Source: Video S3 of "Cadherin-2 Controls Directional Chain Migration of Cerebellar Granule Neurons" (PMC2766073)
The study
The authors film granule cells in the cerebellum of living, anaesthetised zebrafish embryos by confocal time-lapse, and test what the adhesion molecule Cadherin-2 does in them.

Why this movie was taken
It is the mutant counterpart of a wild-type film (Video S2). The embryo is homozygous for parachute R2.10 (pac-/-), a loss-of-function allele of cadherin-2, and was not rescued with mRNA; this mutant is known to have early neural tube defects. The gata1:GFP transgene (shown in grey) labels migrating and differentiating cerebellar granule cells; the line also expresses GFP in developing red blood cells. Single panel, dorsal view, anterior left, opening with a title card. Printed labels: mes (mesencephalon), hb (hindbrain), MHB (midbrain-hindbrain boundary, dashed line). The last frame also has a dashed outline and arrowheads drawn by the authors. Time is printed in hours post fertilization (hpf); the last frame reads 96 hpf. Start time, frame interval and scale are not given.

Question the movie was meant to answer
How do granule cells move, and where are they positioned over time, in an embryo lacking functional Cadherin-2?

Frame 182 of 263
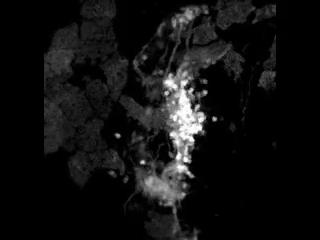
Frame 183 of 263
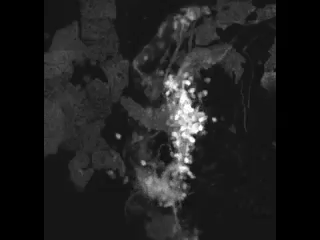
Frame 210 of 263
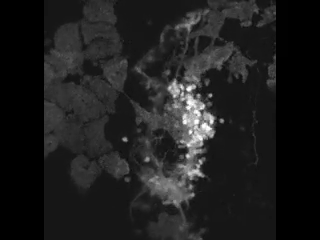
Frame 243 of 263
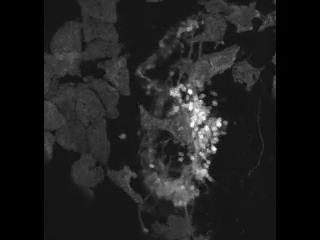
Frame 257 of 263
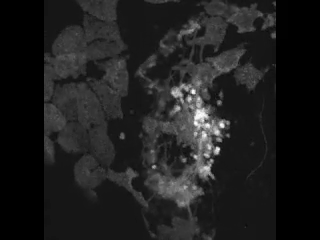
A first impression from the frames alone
Two long beaded fibres grow in sequence, join, pause and hook forward. Seen: a thin beaded fibre extends from one lateral side, a second follows and joins it, and the shared tip passes the cluster's midline level, barely advances for a while, then bends forward. Inference: they are probably axons that fasciculate and cross the midline level without functional Cadherin-2. A pause followed by a turn resembles choice-point behaviour known in commissural axons. Ordered axon growth beside disordered soma positioning would suggest that axon guidance and soma migration depend differently on Cadherin-2. The source cells are outside view, so they may not be granule cells.

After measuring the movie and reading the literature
A similar nerve-like fibre grows in normal fish
In one zebrafish embryo lacking Cadherin-2, two thin nerve-like fibres grow over the hindbrain, come together in the projected image, stall and bend, but a comparable single fibre also grows, slows and forks in the one normal-fish film that could show it, so the fibres say little about Cadherin-2.

The tests that would make this a finding about Cadherin-2 (source-cell tracing, depth, a marker, wild-type siblings) cannot be run on these films, and the one control available speaks against a mutant-specific reading: the single wild-type film that could show such a fibre has one (1 of 1).

What is seen, in one mutant embryo: two thin fibres extend from one lateral side over the hindbrain from about 76-78 hpf. The leading tip advances 68 px in 6.9 h, very roughly 12 um/h if the Figure 2 scale applies. The trailing fibre lies 8-29 px behind, and the two meet around frame 187. The reader's word 'sequence' is not secure, because the earliest dots lie on the trailing fibre's track. The tip then stalls for at least 1.7 h, bends forward and slows again, ending some 45 px beyond the midline level the authors drew at 52 hpf. Display jumps at frames 144 and 183 do not explain growth between them. Tissue drift is 1-2 px during the main advance, but about a quarter of the later advance, and some of the bowing.

That they are axons is likely from the slender shaft, tip growth, spur and bend, but it is inferred. Which axons is open. I lean to peripheral sensory axons near the skin (about 50%), with misrouted granule-cell axons next (about 32%). Two measurements go against my choice: the shaft drifts backward with the granule cluster rather than with the anterior skin, and growth is far faster than published for uninjured trigeminal axons at 78 hpf (0.5 um/h per tip).

The wild-type fibre emerges near 63-65 hpf, slows near y 80-90, thickens and forks. It differs in staying single and short of the midline by 86 hpf. One against one, in very different anatomy, cannot carry that difference. The other four films are not fair tests.

The passages and figures I read in the source paper, including Figure 2 which shows this experiment, do not mention the fibres. Stalling and turning of head skin axons and outgrowth despite reduced N-cadherin are known. Fasciculation, a midline choice point, and separate control of axons and somata by Cadherin-2 remain untested. Single-cell labelling of the lateral source in mutants and siblings would decide.

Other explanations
(1) Misrouted granule-cell axon from the lateral bundle toward the crista cerebellaris, about 32%. For: this line labels granule cells and their axons, the wild-type fibre leaves near that bundle, the shaft moves with the granule cluster, caudolateral granule axons are misrouted in col4a6 mutants. Against: no visible link to a granule cell; a similar fibre in wild type; transverse rather than caudal course. (2) Other axon, about 8%. (3) Skin-cell tail or retraction fibre, about 6%. For: skin cells make long tails here. Against: traced past the cell edge to y about 40-50 and persists as the cell moves. (4) Small vessel, about 3%: the line labels red cells, but the line is continuous, extends slowly and has a spur. (5) Display artefact, about 1%. Separate from identity: a midline choice point is not supported. The stall lies about 28 px past the estimated midline, and the wild-type fibre slows without reaching the midline. Reading the join as fasciculation rather than overlap in projection is plausible but untested.

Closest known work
Nearest, PMC2805760 (passages opened): live trigeminal axons in zebrafish skin; axons cut at 78 hpf regrow and stall, skirt or turn sharply near their old territory. Same: stalls and sharp turns of axons at a similar age. Differs: wild type, injury, identified neurons; uninjured axons at 78 hpf grew only 0.5 um/h per tip. PMC12070061 (passages opened): N-cadherin knockdown or blocking in chick trigeminal neurons reduces outgrowth and fasciculation but does not preclude outgrowth. Same: outgrowth persists. Differs: chick, partial loss, whole nerves. PMC4599943 (passages opened): zebrafish caudolateral granule axons run to the dorsal hindbrain and are misrouted in col4a6 mutants; relevant to the granule-axon rival; different gene. Left as new: only a single live example of two unidentified fibres coming together and passing the midline level in a cadherin-2 null embryo.

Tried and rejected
Display artefact: rejected, tip advance within constant-gain segments. Tissue drift as cause of growth: rejected for 166-202; part of the later advance and bowing is drift. Mutant-specific fibre: not upheld, 1 of 1 testable wild-type film has one. Strict sequence of emergence: not upheld. Automated wild-type ridge detection was unreliable: it picked midline structures before frame 50 and after 138 (y 90-104), so only frames 78-138 are used. S4, S5, S8, S9: none seen, not fair tests. Searches found no paper on single-axon meeting or midline crossing in cdh2-null zebrafish hindbrain; abstract-level search in open papers only, so weak evidence of absence.

